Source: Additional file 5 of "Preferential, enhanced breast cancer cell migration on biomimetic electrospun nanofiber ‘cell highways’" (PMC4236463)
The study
The authors make electrospun polycaprolactone (PCL) nanofibre sheets, aligned or random, as a culture surface modelled on tumour extracellular matrix. They use time-lapse imaging to measure how mammary cell lines and tumour explants behave on them, with or without a gel that releases the chemokine CXCL12.

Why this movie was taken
It tests the platform on tumour tissue rather than on seeded cultured cells. GFP-labelled MDA-MB-231 human breast cancer cells were grown as a tumour in a SCID mouse, and a piece of the tumour was placed on aligned PCL nanofibre. Green is GFP in the tumour cells; the fibres are not labelled. Single panel, Olympus IX81 confocal time-lapse microscope. The coloured numbered circles and lines are cell tracks, apparently from the ImageJ plugin MTrackJ. The caption gives a 24 h period; the methods state one image every 30 min, which does not match the 97 frames, so the interval is uncertain. No scale bar or clock. The fibre direction is not marked. The text links this file to a CXCL12 gradient, but the caption does not mention one, and its direction is not marked.

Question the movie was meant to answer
What do the cells of a tumour explant do on aligned nanofibre over time, in position, movement and shape?

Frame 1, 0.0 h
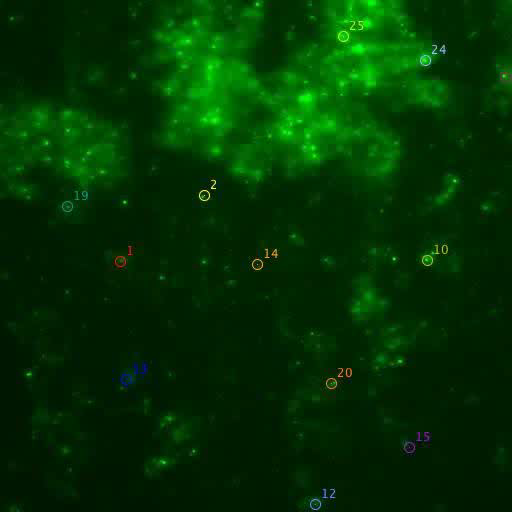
This system is a piece of living human breast tumour resting on a synthetic matrix. The MDA-MB-231 cells carry GFP, which marks them as tumour cells but does not report signalling or motility. Any mouse stroma or vessels that came with the piece would be dark, as are the PCL fibres. In culture these cells are mesenchymal and weakly cohesive. They crawl by pushing out actin protrusions, gripping through integrins and contracting with myosin. Aligned fibres usually confine their adhesions to one axis, so the cells stretch and travel along it. CXCL12, if present here, could bias direction through the receptor CXCR4. The experiment asks whether cells leave real tumour tissue and adopt that guided behaviour.

At the start, most tumour cells remain packed in large, irregular tissue masses, whose haze suggests thick tissue with cells above and below focus. Smaller clusters and scattered GFP-positive spots already lie beyond the edge. They were probably shed when the piece was cut or placed, or crawled out before imaging; some may be debris. Most look compact, and I see no shared axis of elongation, so fibre guidance is not yet evident. The tracked cells, within the mass and outside it, have only starting positions, so movement cannot yet be judged.

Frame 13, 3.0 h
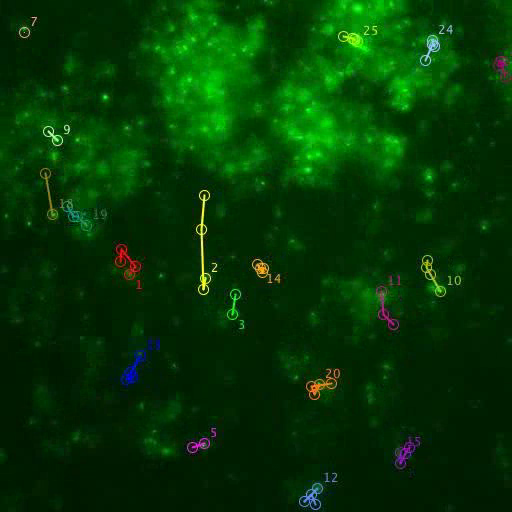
The tumour tissue is loosening while the cells beyond its edge move very unequally. Cell 2 travels fastest, moving almost straight away from the mass for about two hours, then stalling and backing up slightly. Its compact spot can be followed through most images between the marked points, so the run is very probably real and covers many cell widths. Cells 3, 10 and 18 move along a roughly similar axis, but cell 11 goes back toward the tissue, and cells 1, 12 and 14 turn or hover. Such mixed behaviour argues against drift of the whole field. It probably reflects differences in adhesion and polarity; fibre guidance is possible, but a shared CXCL12 response is not evident.

Within the masses, clefts widen. The smaller mass becomes dimmer while its outer edge spreads, and more separate GFP-positive bodies appear in the bare zone outside the tissue, although the main lower border barely advances. Weak cell–cell cohesion could allow this rearrangement, although settling or refocusing of thick tissue could contribute. Cell elongation remains unresolved.

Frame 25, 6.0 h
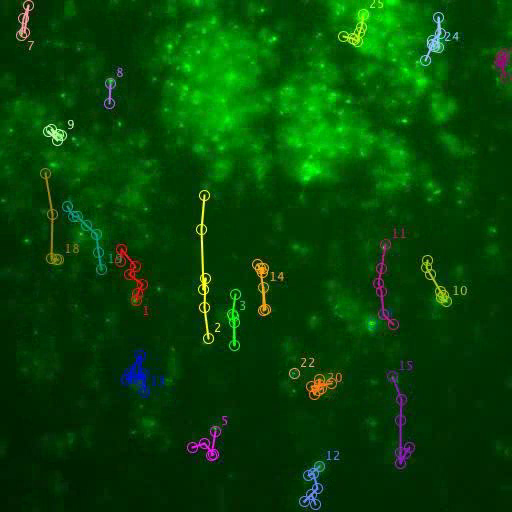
Many tumour cells are now moving along one shared axis, but in opposite directions. Cells 2, 3, 14 and 18 move away from the main mass on nearly parallel paths, and cell 19 turns onto the same line. Cells 11 and 15 travel toward the tissue along that axis. Unnumbered GFP-positive bodies far from the tissue favour the axis too, whereas the authors' companion movie of seeded cells on random fibres shows almost no common axis. This strengthens the case for contact guidance: aligned fibres would favour an axis without choosing a direction, whereas drift or a dominant CXCL12 response should favour one direction. The fibre direction remains inferred.

Movement is intermittent. Cell 14 leaves its hovering spot in one long step by 4 h, then nearly stops; cell 18 also advances and stalls. Cycles of protrusion, adhesion and release probably underlie this, though the tracks advance about hourly and hide finer timing. Cells 9, 13 and 20 mostly hover, perhaps because they are poorly attached or unpolarised.

The tissue edge has begun to spread: the main border shifts only by about a cell width, but the side lobe extends further and GFP signal rises in the bare zone beyond. Cells leaving or tissue flattening could both do this. The axis shows in paths, not yet in resolvable cell shape.

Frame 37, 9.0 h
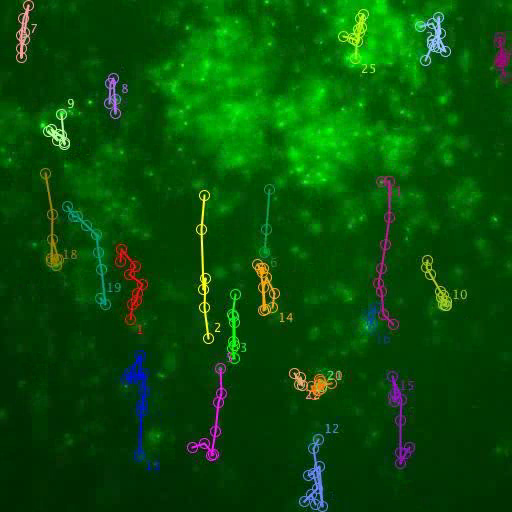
The tumour cells keep using the same axis, and individual cells now reverse on it. Cell 5, after an early sideways turn, travels straight toward the tissue. Cell 12 heads away by 7 h and then back past its earlier position, while cell 8 shuttles to and fro. Contact guidance would allow such reversals, with a cell probably repolarising by swapping its front and rear; a steady CXCL12 bias would make them less likely.

Cell 13 creeps outward by 7–8 h, then makes a long step away from the mass by 9 h, so its earlier hovering probably meant weak polarity rather than inability to move. Cell 11 reaches the tissue edge by 8 h, then stalls and shifts sideways, perhaps engaging cells there. Cell 6, tracked from 7 h just outside that edge, moves outward and could be a recent escapee, though its exit is not seen. Cell 2's track gains no points, so it may be stationary or lost.

The tissue lobes blur together and the bare zone beyond the border keeps filling with GFP-positive bodies, while the border itself edges outward by only a cell width or so. Loosening with cells moving out would explain this; flattening of the tissue or out-of-focus glow could add to it.

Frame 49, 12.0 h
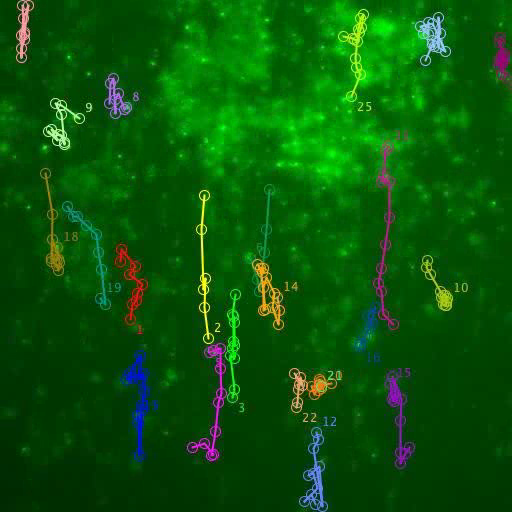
The tumour cells still shuttle along the shared axis in short bursts, and the pattern now includes tissue re-entry as well as escape. Cell 11, after stalling at the tissue edge, steps on toward the mass by 11 h and then slows beside its bright cells, so its earlier pause was not a lasting arrest. Cell 25, within the tissue region, travels the opposite way, toward the outer border. Similar axes inside and outside the mass suggest that fibre contact may guide cells there too, though depth is unresolved.

Cell 13 turns back along its own path, and cell 6 advances before partly retracing its course, while cells 3 and 22 step outward. Repeated front–rear switching probably explains this, and still argues against a dominant CXCL12 bias. Guidance is incomplete: cell 9 turns sideways, cell 16 drifts obliquely and cell 10 hovers.

The tissue grows patchier but not dimmer overall, and its border creeps outward as the zone beyond it fills further, reaching about four-fifths of the tissue's own signal. That fits gradual spreading of weakly cohesive cells, although overlying haze may exaggerate it.

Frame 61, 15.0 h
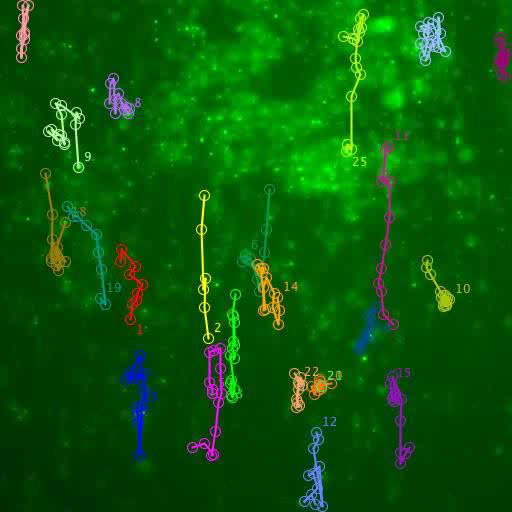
Tumour cells inside and outside the tissue still move in bursts along the shared axis, and reversal remains common. Cell 25 makes one long step toward the outer border by 13 h, then stalls beside bright neighbours without leaving. A bright body occupies several intermediate positions during that hour, so the run may be real, though crowding still makes identity uncertain. Crowding or cell–cell contact may hold it at the end.

Cell 5 had travelled toward the tissue. It now runs back away from it, beside its old path, while cell 22 returns toward the tissue. Such switching fits repolarisation along guiding fibres better than a steady CXCL12 pull. Cell 9 steps outward along the axis by 15 h, so its sideways turn did not mean lasting loss of guidance. Guidance stays loose: cell 18 backtracks obliquely, cell 6 shifts sideways, and cells 10 and 24 stay local.

Cells 1, 2, 11, 12, 14, 15 and 19 gain no clear track points. Unnumbered bodies far from the tissue have slowed too, with about a tenth now shifting by more than a body width per hour against about a third at first, so some of this is probably real arrest. Bodies nearer the tissue stay mobile, and its border moves out by roughly another cell width.

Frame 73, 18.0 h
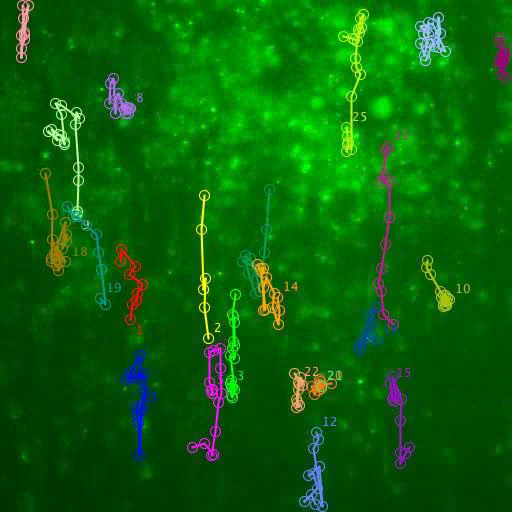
The tumour cells keep moving in bursts along the shared axis, though fewer make long runs. Cell 9 continues the outward run it began by 15 h, travelling nearly straight until about 17 h and then slowing. A cell that wandered sideways earlier can therefore still polarise persistently, probably once its adhesions engage aligned fibres. Cell 25, stalled near the outer border, creeps back into the tissue in small steps from about 16 h. Its slow reversal suggests that crowding or cell–cell contact limits exit without abolishing motility. Cell 18 turns outward again, while cells 3, 8 and 10 stay local. These opposing choices still weigh against a dominant CXCL12 pull.

Within the tissue, the bright concentration near the border disperses into a patchier field with more separate, rounded GFP-positive bodies. The border moves out by two or three cell widths, and similar bodies now crowd the formerly bare zone. Loosening through weak cohesion would produce both. Fine detail stays about equally sharp, so a general focus shift is unlikely, though flattening of the tissue remains possible. The spreading has no sharp front, and elongated shapes remain unresolved.

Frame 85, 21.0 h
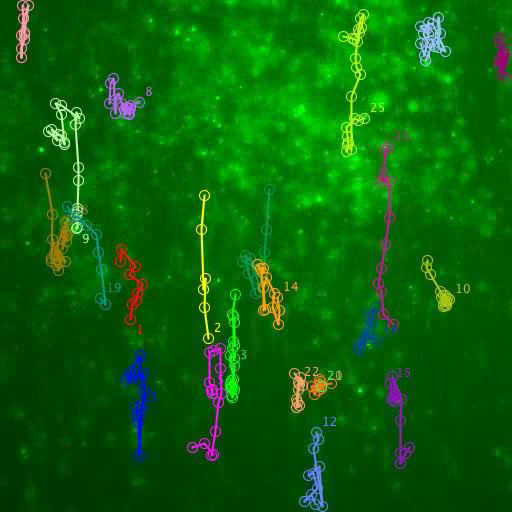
The tumour cells are now making mostly short, local moves, and the few still active keep switching direction on the shared axis. Cell 9, after its long outward run, shuttles back and forth and gains only a little ground by 21 h. Cell 18 turns back toward the tissue side, and cell 3 returns part-way along its own path by 20–21 h. Probably these cells remain attached to guiding fibres but no longer hold a stable front. Their opposing turns still give no sign of a dominant CXCL12 pull. Unnumbered bodies far from the tissue hardly move, so the quietening is not just a matter of lost tracks.

Cell 25 creeps inward until about 19 h, then edges sideways across the axis. Contact with neighbours or tissue texture may steer it more than fibres do there. Cell 8 also sidesteps, while cell 10 hovers.

Several rounded bodies in the tissue lose definition within about 1.5 h, but overall sharpness falls only slightly, so local movement in depth is as likely as a focus change. The border spreads further beneath one lobe and has nearly levelled off beneath the others, where signal just beyond it fades a little after about 19.5 h.

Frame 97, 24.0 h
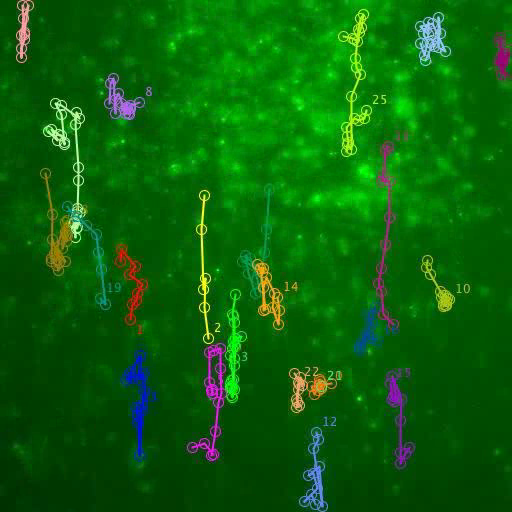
The few tumour cells still gaining track points make only short moves, so the movie ends with local shuttling rather than sustained escape. Cell 9 takes one small outward step and then appears to turn back toward the tissue, though crowded tracks make this uncertain. Cell 3 moves a little toward the tissue, steps sideways by about 23 h and then partly returns. Cell 25 takes one short step inward at 22 h and stops. These cells are probably still adherent and able to protrude, but hold no stable front.

The tissue's lower margin changes more. Bodies along it line up from about 22.5 h into a brighter band running across the migration axis, while the tissue just inside dims by about a fifth and the signal just beyond stays level. Cells gathering at the edge or contractile compaction could redistribute signal in this way; a local focus change is not excluded. The margin does not advance in these hours, but it now lies several cell widths beyond where it started.

Over 24 h, paths support axial contact guidance with frequent reversals, alongside gradual spreading of the tissue and slowing of the outermost cells, and no dominant CXCL12 bias is visible. Fibre-guided elongation remains unproven because most cell outlines are unresolved.

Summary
GFP-positive breast tumour cells sit in thick, weakly cohesive tissue and around it on aligned PCL. They probably crawl by cycles of protrusion, integrin adhesion and myosin contraction, with fibres confining those adhesions to one axis. At 0 h most signal lay in dense masses, with scattered cells already outside. By 3 h cell 2 had run away from the tissue, while others turned or hovered. By 6 h many paths shared one axis but ran in opposite directions. From 7 to 15 h cells 5, 12, 13 and 22 reversed along it, cell 11 moved back to the tissue, and cell 25 stepped toward the outer border from within. Cell 9 ran outward between about 15 and 17 h. Meanwhile the tissue lobes merged and became patchy, and the bare zone beyond the border filled with GFP-positive bodies: its signal rose from about a third to nearly nine-tenths of the tissue's. The border crept out by several cell widths by 21 h, then held, and a brighter band formed along it after about 22.5 h. The outermost cells slowed from about 9 h, and after 18 h tracked cells mostly shuttled locally.

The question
Partly answered. Tumour cells on and near the explant move individually, in bursts, along a shared axis and often reverse; the 6, 12 and 18 h frames show this best. Unnumbered bodies show the same axis. Seeded cells in the companion movies share an axis on aligned fibres and almost none on random ones, which supports fibre guidance, although the fibre direction here is inferred and no explant on random fibres is shown. Position changes gradually: the tissue spreads without a sharp front, through cells moving out, flattening, or both, with some out-of-focus glow possible. Some tracked cells move away and others return, and no single exit from the mass is clearly followed. Shape is not answered: most bodies look compact and near the resolution limit, unlike the clearly elongated seeded cells on aligned fibres. A few slightly elongated bodies far from the tissue lie mostly along the axis after 12 h, which is only a hint. No CXCL12 bias is visible, but with presence and direction unconfirmed, this is not a test of chemotaxis. Slowing among outer bodies is measurable, although some may be debris, and the fate of individual lost tracks is unknown.

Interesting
1. Cell 5 runs toward the tissue, then back beside its old path (6–15 h). It may have repolarised and switched to a neighbouring fibre. The reversal is fairly certain, the fibre switch a guess. Label the fibres and image a polarity marker, such as the Golgi or active Rac1, at short intervals.

2. Cells 9 and 13 hover for hours before moving off along the axis, while cell 10 moves early and then hovers to the end. Motility may switch between unpolarised and persistent states, perhaps as adhesions engage fibres. I am moderately confident in the behaviour, less in the cause. Test with paxillin and actin reporters, or integrin blockade.

3. Far from the tissue, the share of bodies shifting by more than a body width per hour falls from about a third to under a tenth, while those near the tissue stay mobile until about 18–21 h. Cells may tire, settle into firm adhesion or depend on signals from the tissue; immobile debris could also dilute the count. The slowing is fairly certain, the cause a guess. Add a viability dye and compare live with fixed tissue, or replaced medium.

